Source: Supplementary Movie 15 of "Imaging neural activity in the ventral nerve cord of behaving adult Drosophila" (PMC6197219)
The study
The authors open the dorsal thorax of adult female Drosophila, removing flight muscle and part of the gut, and use 2-photon microscopy to record from the ventral nerve cord and neck (cervical) connective while the tethered fly moves its legs on an air-supported foam ball.

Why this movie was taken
It sets side by side two ways of scanning the same neuron class, the A1 (DNa01) descending neurons, a left-right pair. Left column: coronal section (x–z, vertical is depth), made with a piezo-driven objective. Right column: horizontal section (x–y, one depth). Top: fluorescence; bottom: side-view infrared video of legs and spotted ball (10 mm diameter). The columns have separate clocks and appear to be separate recordings. Colours, as in the paper's other A1 recordings: GCaMP6s cyan (brighter with calcium), tdTomato red (calcium-independent anatomical marker). Printed times run from 0 to about 130 s. Scale, playback speed and exact horizontal imaging site are not stated.

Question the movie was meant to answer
How do the images of the A1 axons in each scanning plane compare over time as the fly behaves?

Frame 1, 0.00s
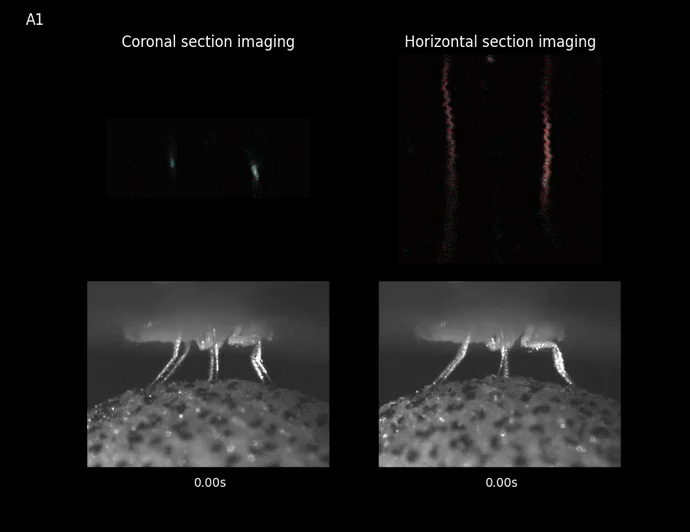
A1 (DNa01) is a left-right pair of descending neurons, whose cell bodies and dendrites sit in the brain and whose axons run through the neck connective into the ventral nerve cord, where they influence leg circuits. Other work links DNa01 to turning, with left-right differences in activity biasing the direction. Spikes admit calcium and brighten GCaMP6s, which decays over roughly a second or more and so smooths individual spikes. tdTomato ignores calcium and shows where the axon lies, so a rise in GCaMP6s relative to tdTomato suggests activity, while a shared change suggests the axon has moved relative to the focus. The experiment tests how well each plane follows these thin axons as behaviour shifts the tissue.

In the coronal section each axon is cut across, giving two spots stretched in depth by the optics. Both show GCaMP6s, one more strongly, but one frame cannot separate activity from expression or focus. In the horizontal section the axons run lengthwise, tdTomato dominates, and calcium is probably low. Both fade toward one end, probably as they leave the plane, and their rippled outline probably reflects motion during scanning. Both recordings show legs planted on the ball, consistent with standing, though a still cannot exclude walking.

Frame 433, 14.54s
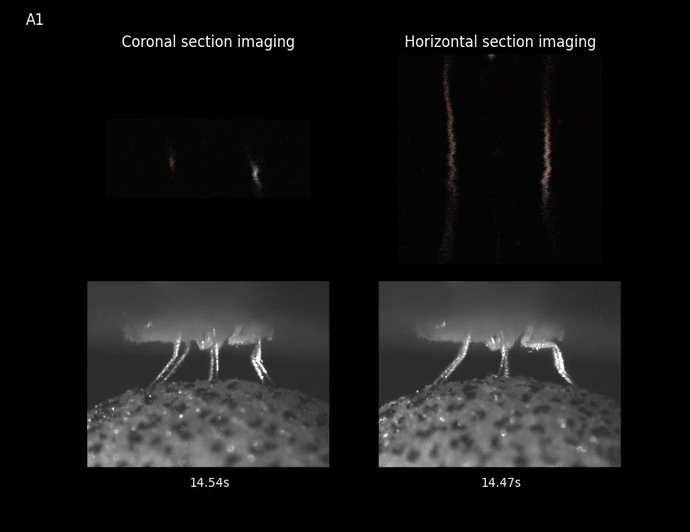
Both flies stay standing, with legs planted and the ball's spots nearly unmoved, so the earlier reading of standing holds. In the coronal section the A1 axons change little. The weaker axon looks GCaMP6s-rich only in the opening image. By 0.23 s it is near balance, too fast a loss for GCaMP6s decay, so the first value is probably noise. After that it drifts slightly toward tdTomato, while its partner's ratio slips only from about 1.2 to 1.1. Such a steady ratio could mean weak tonic firing in the stronger axon, or simply its resting ratio.

In the horizontal section the axons first shift rather than activate. Near 9.6 s both lose tdTomato along one end, keeping only a short sharp stretch toward the other, and they have largely recovered by 10.0 s. A loss shared by both axons and the calcium-independent marker means the tissue tilted or changed depth. With the legs still, the gut, abdomen or another body movement probably pushed the cord. From about 14.0 s the GCaMP6s ratio then rises in both axons together, by 10–15% at 14.47 s, while the legs make only a faint movement. A change of focus would not by itself alter the ratio, so both A1 neurons have probably begun to fire.

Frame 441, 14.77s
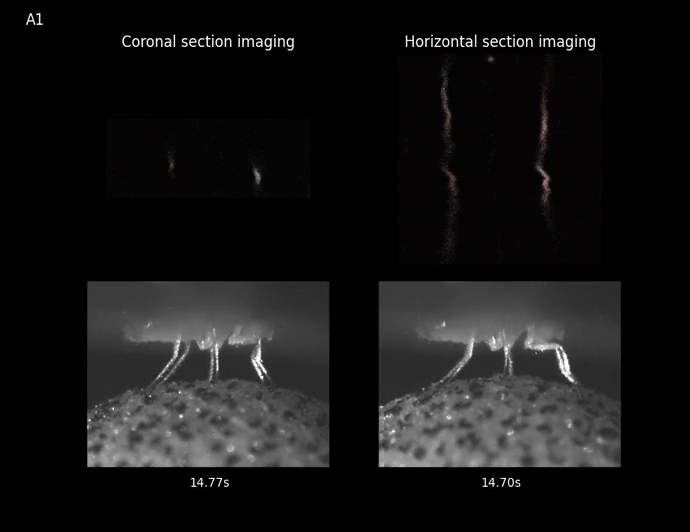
The fly in the horizontal recording now pushes on the ball, and its nerve cord is jolted as it does so. Between 14.47 and 14.70 s the visible feet and the ball's spots slide a short way in the same direction while the body stays fixed. The legs therefore seem to be moving the ball in stance, with no visible leg lifted, as in a postural shift or the start of a step.

Both A1 axons show a sharp sideways kink at the same level. Because the image is built line by line, this probably records a sudden tissue displacement partway through the scan rather than a real bend. Leg or body muscles probably transmit the force to the cord. tdTomato marks the kink too, but the GCaMP6s ratio stays raised in both axons and edges higher. That rise began about half a second before the push, and GCaMP6s lags spikes, so bilateral A1 firing came early enough to contribute. The frames show the order, not the cause.

In the coronal recording the fly still stands and the axons' left-right difference persists, with only slight dimming, within the noise.

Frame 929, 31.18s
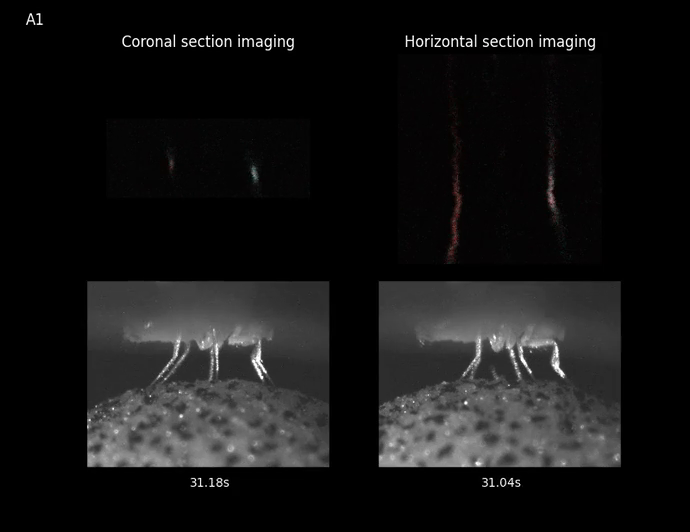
The fly in the horizontal recording bursts into leg movement, and its two A1 axons swap which carries the higher GCaMP6s ratio. The left-right difference starts before walking. After the push, one axon's ratio falls back by about 16 s, but the other's keeps climbing to balance by 18.7 s, about half as high again as at the start, with the legs planted except for a brief shift near 17.6 s. This axon dominates at 22.87 s, as legs lift, and at 25.44 s, as they swing and blur, while its partner stays mostly tdTomato. The partner then gains GCaMP6s between about 25.5 and 27.3 s as the leader's ratio falls by nearly half over two seconds. By 28.24 s the legs are planted in a new stance, and the partner keeps most of its gain through 31.04 s. Tissue motion still kinks the axons and moves them through focus, but hardly explains opposite ratio changes. One-sided A1 firing is likelier, in keeping with its known role in turning, though a side view cannot confirm a turn.

The coronal fly keeps standing and its left-right difference persists. Near 25.1 s both axons drop deeper together, and within half a second one shifts toward its partner and returns, probably from internal body movement. Both stay in view because this plane spans depth.

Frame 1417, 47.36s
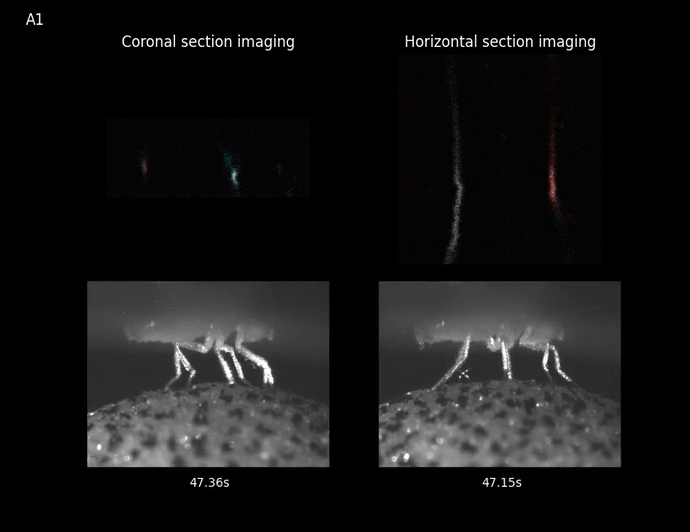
The fly in the horizontal recording ends its standing bout and moves its legs again, and the A1 axon that led the earlier burst regains the higher GCaMP6s ratio. Until about 38 s the legs stay planted and the partner keeps its moderate GCaMP6s. That is longer than indicator decay alone would allow, and its ratio is clearly higher than when this fly first stood, so it probably fired tonically. The returning leader starts to gain GCaMP6s at about 38.5 s, around a brief leg shift and before sustained stepping begins near 40 s. By 41.78 s the axons have swapped, one rising as the other falls, and the new asymmetry lasts to 47.15 s. This second pairing with movement strengthens the case for one-sided A1 drive, though turning remains unconfirmed. At 44.58 s the active axon almost leaves the plane while its partner kinks, so tissue motion nearly hides the signal.

The coronal fly also breaks its stand. Its already brighter axon gains GCaMP6s by 44.78 s while its partner stays tdTomato-rich, consistent with one-sided firing. By 47.36 s the legs are rearranged and both axons have shifted sideways together, probably dragged with the cord, yet both remain measurable.

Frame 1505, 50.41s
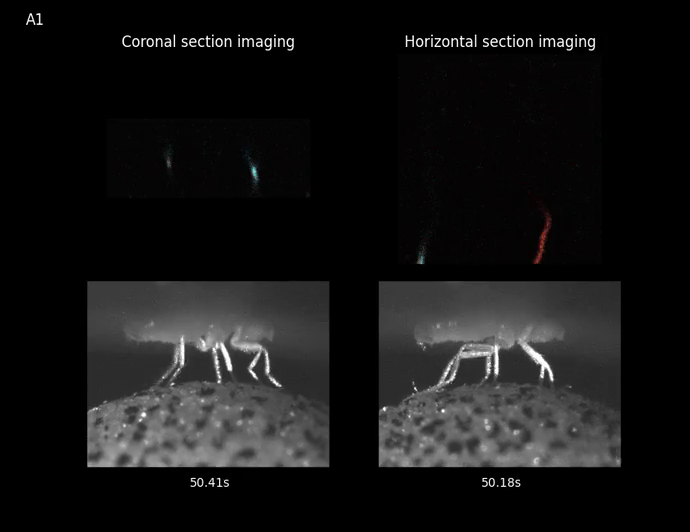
Both flies now walk, and their A1 axons keep the left-right difference while the moving body displaces the cord. In the horizontal recording, stepping begins by 48.08 s, with blurred legs and matching zigzags along both axons, so the tissue is probably vibrating within a single scan. As steps continue, both axons drop out of the plane progressively from one end, leaving short stretches at 50.18 s. The leading axon stays GCaMP6s-rich where visible and its partner tdTomato-rich, consistent with continued one-sided firing, but most of the signal along their length is lost to tilt or depth change.

The coronal fly spins the ball fast enough to blur its spots at 49.00 and 49.47 s. Its brighter axon's GCaMP6s ratio dips toward balance, then rises by 49.94–50.41 s, while the partner moves from tdTomato-rich toward balance. Firing may therefore have increased in both, unequally, though the signals are dim. The pair shifts sideways almost as a unit, as expected if the cord moves, and both cross-sections remain measurable.

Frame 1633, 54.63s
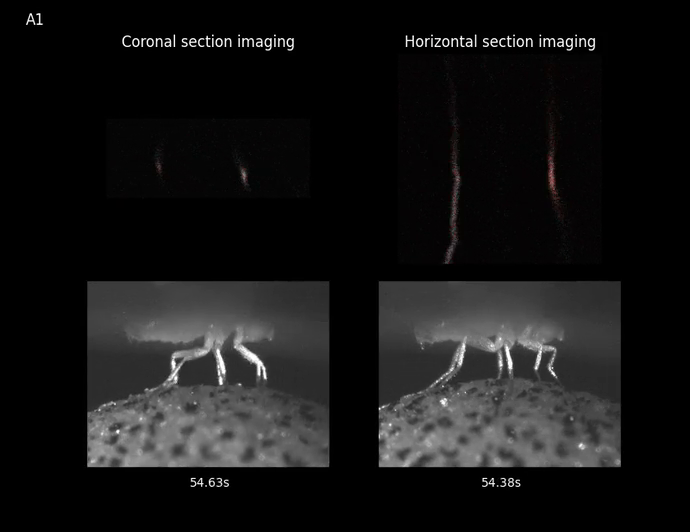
Both flies stop walking, and the A1 axons that were most active while moving lose calcium. The coronal fly has its legs planted by 51.82 s, yet its brighter axon is still GCaMP6s-rich. The ratio falls to about balance between 52.52 and 52.94 s and lies slightly on the tdTomato side by 53.93 s, with the partner following. A decline of one to two seconds fits indicator decay after firing drops. The legs have rearranged again by 54.63 s without a rise in ratio, so leg movement need not bring a prompt A1 signal.

In the horizontal recording the change is opposite on the two sides. The leading axon is GCaMP6s-rich at 52.28 s, fades to a faint stub by 52.51 s and is almost gone at 52.98 s, as a hind leg extends backward off the ball. When it returns at 53.21 s its ratio has fallen to balance. Over the same interval the partner, which stays in view, nearly doubles its ratio, though it remains tdTomato-rich. The left-right bias therefore collapses from both sides as movement ends, as expected if drive to one axon falls while the other is released, though tissue displacement hid the leader's fall. Both recordings show brief zigzags around the time the legs settle, so internal movement probably also shakes the cord.

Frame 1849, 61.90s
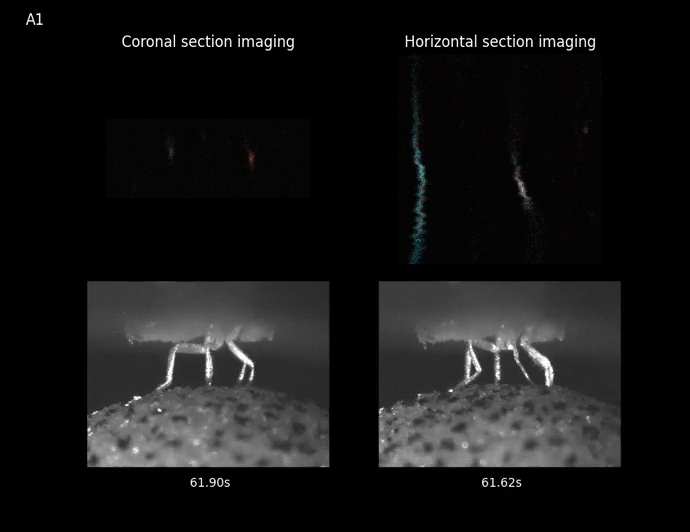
Each fly starts moving again, and in each one A1 axon gains calcium. In the horizontal recording, standing lasts through 55.55 s as both axons become tdTomato-rich, continuing the earlier decay. The legs have moved by 56.71 s, but both axons then lie largely out of plane, so the onset of firing is hidden. By 58.12 s one axon is gaining GCaMP6s while its partner stays tdTomato-rich. Legs keep changing position, one lifting off the ball at 60.45 s, and the signal strengthens through 61.62 s, when the partner also reaches balance. This suggests sustained, unequal drive to both axons, probably including descending turn-related commands. Their matching sideways shift and zigzag show that the cord is moving too.

In the coronal recording, the dimmer axon becomes GCaMP6s-rich by 55.80–56.98 s as the legs rearrange, while its partner turns tdTomato-rich. The fly then stands, and the GCaMP6s ratio declines over a few seconds. Legs move again by 61.90 s without a clear new rise, so A1 activity does not accompany every leg movement.

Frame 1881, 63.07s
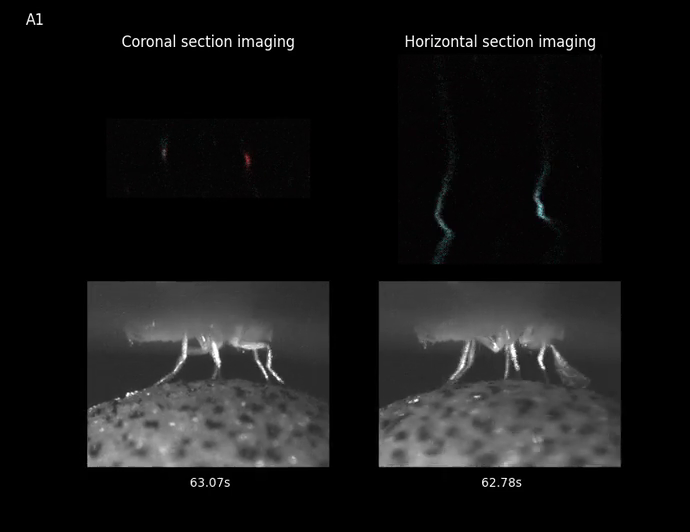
A second A1 axon joins the first in the horizontal fly while it walks. The partner, near balance through 62.08 s, gains GCaMP6s relative to tdTomato by 62.32 s and becomes strongly GCaMP6s-rich by 62.55 s, completing a rise of more than twofold in about a second and a half. The former leader's ratio dips briefly at the same time but stays on the GCaMP6s side, then begins to recover by 62.78 s. That dip is short for GCaMP6s and coincides with strong tissue movement, so it need not mean reduced firing. Drive to both axons, with the balance moving toward the second, is the safer reading. A change of steering could explain this, but the side view cannot show it. Legs swing throughout, and the axons bend together as the cord moves during the scan.

The coronal fly also steps, its legs swinging and the ball's spots shifting, yet one axon stays near balance and the other, already tdTomato-rich, loses still more GCaMP6s. Walking can therefore go with falling A1 calcium on one side, as expected if A1 shapes direction more than stepping itself. The tdTomato-rich axon briefly shifts sideways and deeper at 62.37 s but stays visible because the plane spans depth.

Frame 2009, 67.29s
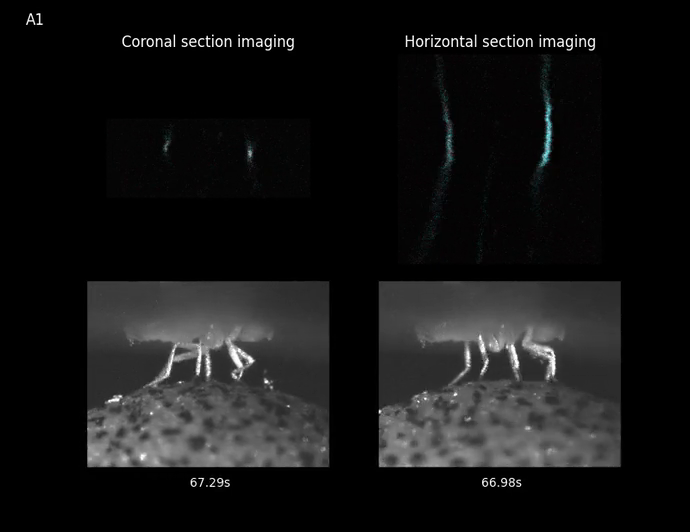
Both flies keep walking, and both A1 axons carry raised calcium in each, pointing to bilateral rather than strictly one-sided drive. In the horizontal recording, each axon is GCaMP6s-rich wherever it stays in plane by 64.88 s, and one becomes clearly the stronger by 66.98 s as legs swing and the ball spins fast enough to blur its spots. Sustained unequal firing would fit fast walking with a turning bias, though turning is not visible here. A faint third process appears between the axons at 66.98 s, probably another labelled fibre brought into the plane by a depth change.

In the coronal fly, one axon gains GCaMP6s by 64.48–65.18 s. Its partner starts far lower but begins to rise at almost the same time, by about 65.2 s, and its ratio roughly triples to reach balance near 66.6–67 s. The two axons therefore seem to be recruited within about half a second of each other during ongoing stepping, the partner showing the larger change. A1 activity varies within a walking bout rather than simply marking it.

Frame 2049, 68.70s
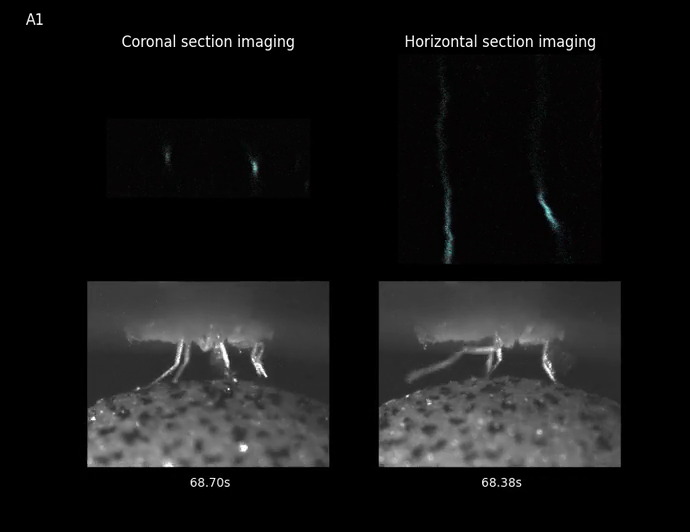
A1 drive stays bilateral but unequal in the horizontal fly, while stepping tilts its cord through the focal plane. The stronger axon keeps a high GCaMP6s ratio wherever it is sharp, but the sharp stretch moves to one end of the axon at 67.45–67.68 s as a leg swings, returns with a kink at 67.92 s as the ball spins fast enough to blur, then shifts endward again as a leg reaches off the ball. Its partner nearly vanishes and returns GCaMP6s-rich, so the dropout was probably loss of focus rather than silence. The faint third process is gone by 67.22 s, which fits a depth change.

The coronal fly shuffles its legs, rocking the ball only slightly until about 68.2 s. Its later-recruited axon then becomes the GCaMP6s-richer one by 68.70 s, as the legs and ball move further, while its partner stays near balance; this suggests a modest one-sided increase in firing. Both axons jump sideways and deeper together at 68.00 s, yet remain measurable.

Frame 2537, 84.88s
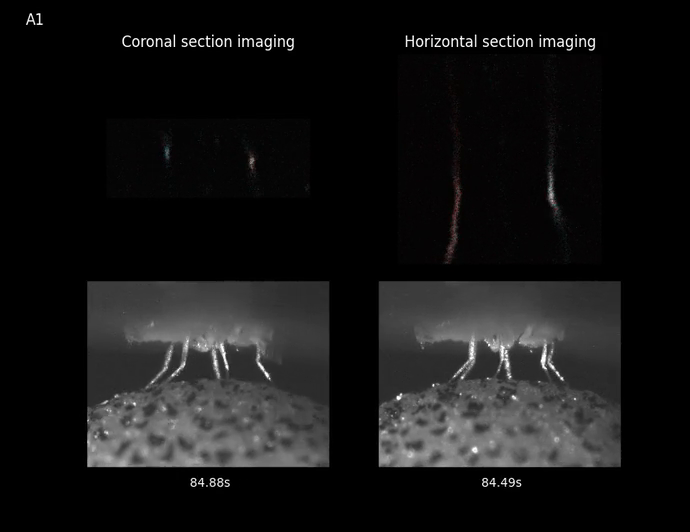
Both flies stop walking and their A1 calcium declines, then rises again around the next movements. In the coronal fly, the legs are planted by 71.28 s and the axon near balance at 68.70 s is now GCaMP6s-rich, so the pair's bias has swapped. By 74.09 s it is back to balance and its partner is tdTomato-rich. This difference holds through 82.30 s with little leg movement, but it is the reverse of the one seen during the fly's first long stand, when the same partner had the higher ratio, about 1.1 against 0.4 now, with tdTomato nearly unchanged. A fixed difference in indicator expression cannot reverse, so calcium at rest seems to depend on recent activity, probably through tonic firing that differs between stands. By 84.88 s the legs and ball have shifted and both ratios have risen, suggesting bilateral recruitment.

The horizontal fly stands through 76.32 s as both axons fade from GCaMP6s-rich to roughly balanced. As its legs move at 79.12 and 81.92 s, one axon nearly disappears and the other keeps only a short stretch, which becomes GCaMP6s-rich, consistent with firing. By 84.49 s the legs are planted; the hidden axon returns tdTomato-rich and its partner near balance. One-sided drive is plausible, but tissue displacement concealed the comparison that would show it.

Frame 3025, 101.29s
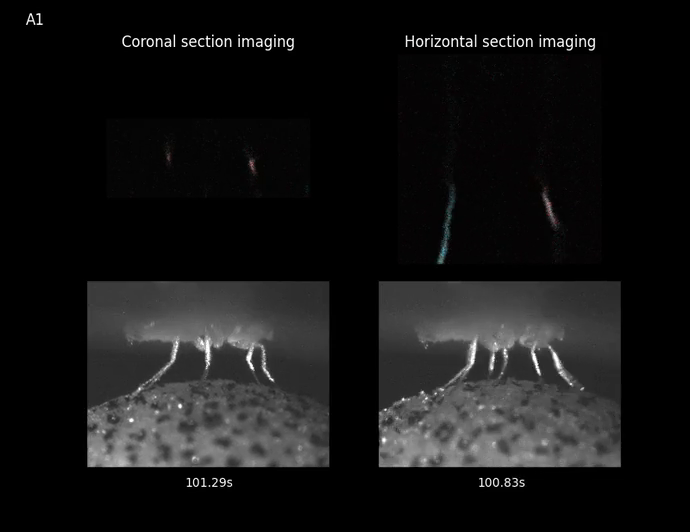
A1 activity in the horizontal fly shifts from one axon to the other within a walking bout. While the fly stands through 90.09 s, one axon stays tdTomato-rich and its partner near balance. As legs swing at 95.46 s, the partner becomes GCaMP6s-rich while the first almost leaves the plane, so its calcium cannot be judged. By 98.03 s, with legs still swinging, both are GCaMP6s-rich; by 100.83 s the first stays so while the partner falls to tdTomato-rich. That fall over nearly three seconds fits indicator decay after firing drops, and it happens while the fly is still stepping, so the bias has passed to the other side, perhaps with a change of steering.

The coronal fly moves its legs at 87.69 and 90.51 s, and one axon becomes GCaMP6s-rich while its partner turns strongly tdTomato-rich, consistent with one-sided drive and reduced firing on the other side. After the fly stands from 93.09 s, the active axon loses GCaMP6s while the suppressed one recovers somewhat. By 95.90 s both have converged at a similar tdTomato-rich ratio, about 0.7, where they mostly remain. This stand therefore has almost no left-right bias, unlike the earlier ones, another sign that the resting difference is a state of the neurons rather than fixed expression.

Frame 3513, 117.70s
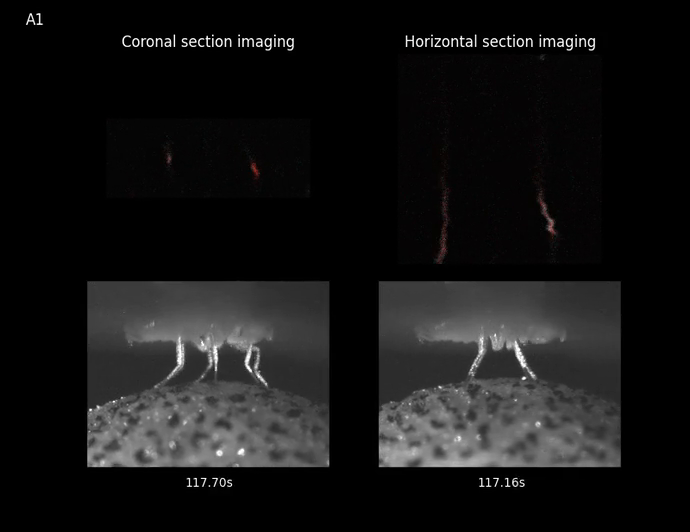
The horizontal fly moves from weak one-sided A1 drive to bilateral drive during walking, and both axons then lose calcium. With most legs planted through 108.99 s, the leading axon drifts only slowly from GCaMP6s-rich toward balance, slower than indicator decay alone, so it probably kept firing. Its partner becomes steadily more tdTomato-rich, so the bias outlasts the walk. At 111.56 s the ball spins fast enough to blur and both axons are GCaMP6s-rich, the partner's ratio having more than doubled in about two seconds. It is still bright at 114.36 s, when both forelegs reach forward together off the ball. By 117.16 s that pair is out of view, probably drawn up to the head, which fits foreleg grooming, and both axons are tdTomato-rich. A1 drive therefore seems to have fallen with the end of walking rather than with the end of all leg use.

In the coronal fly, one axon gains GCaMP6s at 104.11–106.68 s as legs lift, then loses it by 109.50 s when the fly stands. Its partner moves the other way, its ratio falling during the same bout from about 0.7 to 0.3, while its tdTomato holds steady, and it stays there as the fly stands. One side is driven while the other is probably quietened, a see-saw pattern also recorded from steering descending neurons of the same group (PMC12279373). By 117.70 s the legs have rearranged without a clear rise.

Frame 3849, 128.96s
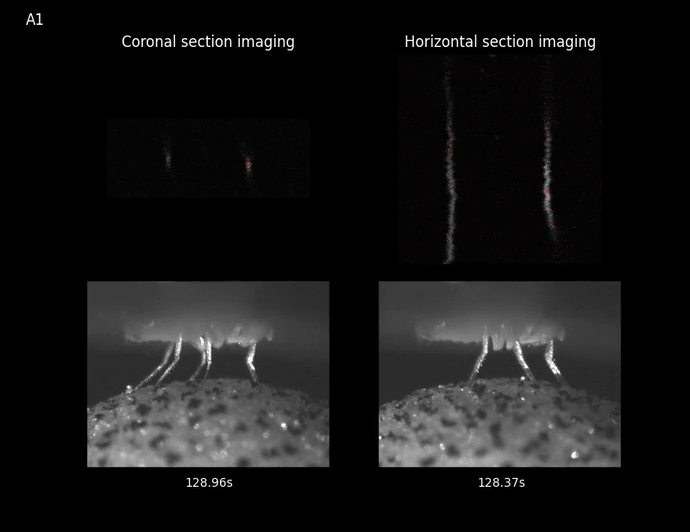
In the coronal fly, both A1 axons gain calcium around a bout of leg movement, starting about half a second apart. One becomes GCaMP6s-rich by 119.58 s, as the legs reposition, and is fading by 121.46 s, reaching balance by 123.33 s, a decline compatible with indicator decay. Its partner, strongly tdTomato-rich until about 119.3 s, then climbs as well. Its ratio roughly doubles by 121 s, with tdTomato holding, though it still falls short of balance. Meanwhile the hind legs lift together off the ball near 120 s, probably for a brief rub, before the fly stands. The partner keeps its raised ratio through 128.96 s, so drive on that side probably continues at rest. It shifts sideways at 127.08 s, and near 127.5 s both axons drop deeper together with the feet still planted, probably from internal body movement, yet both stay in view.

The horizontal fly's forelegs are back on the ball by 119.03 s, then lift together again at 121.6–122.1 s, so grooming probably recurs. Regular, matching zigzags at 119.03 and 120.90 s suggest the cord is vibrating within a scan. From 122.77 s the legs stay mostly planted, yet both axons, already less tdTomato-rich than at 117–118 s, drift on toward balance by 128.37 s. A focus change alone should not alter the ratio, so weak bilateral firing at rest is possible, though the signals are dim.

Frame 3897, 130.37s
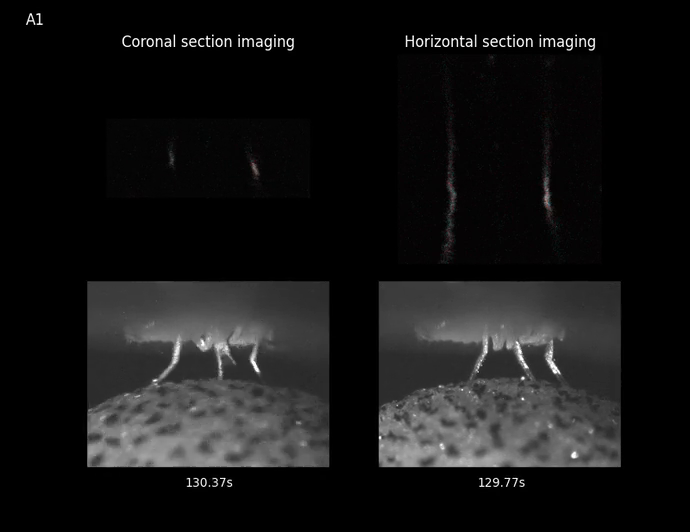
The coronal fly goes from standing to stepping, and its A1 axons are moved before their calcium changes much. One leg flicks by 129.19 s and lands in a slightly new place. The tdTomato-rich axon shifts away from its partner by 129.43 s, probably as leg or body muscles pull on the cord. Stepping resumes at 130.13 s, and by 130.37 s the ball spins fast enough to smear its spots. The shifted axon moves slightly toward balance while its partner stays near balance. This could be early recruitment, but GCaMP6s rises too slowly, and the recording stops too soon, to judge A1's role in this bout.

The horizontal fly stays planted. By 128.60 s both axons have lost their fine zigzag and dimmed, tdTomato included, back to the brightness they had about a second before. A shared change within a quarter second is too fast for calcium decay, so a brief cord vibration probably ended. The fluorescence image then stops updating while the leg video and clock run on, so the unchanging axons after 128.60 s say nothing about A1 activity in this fly.

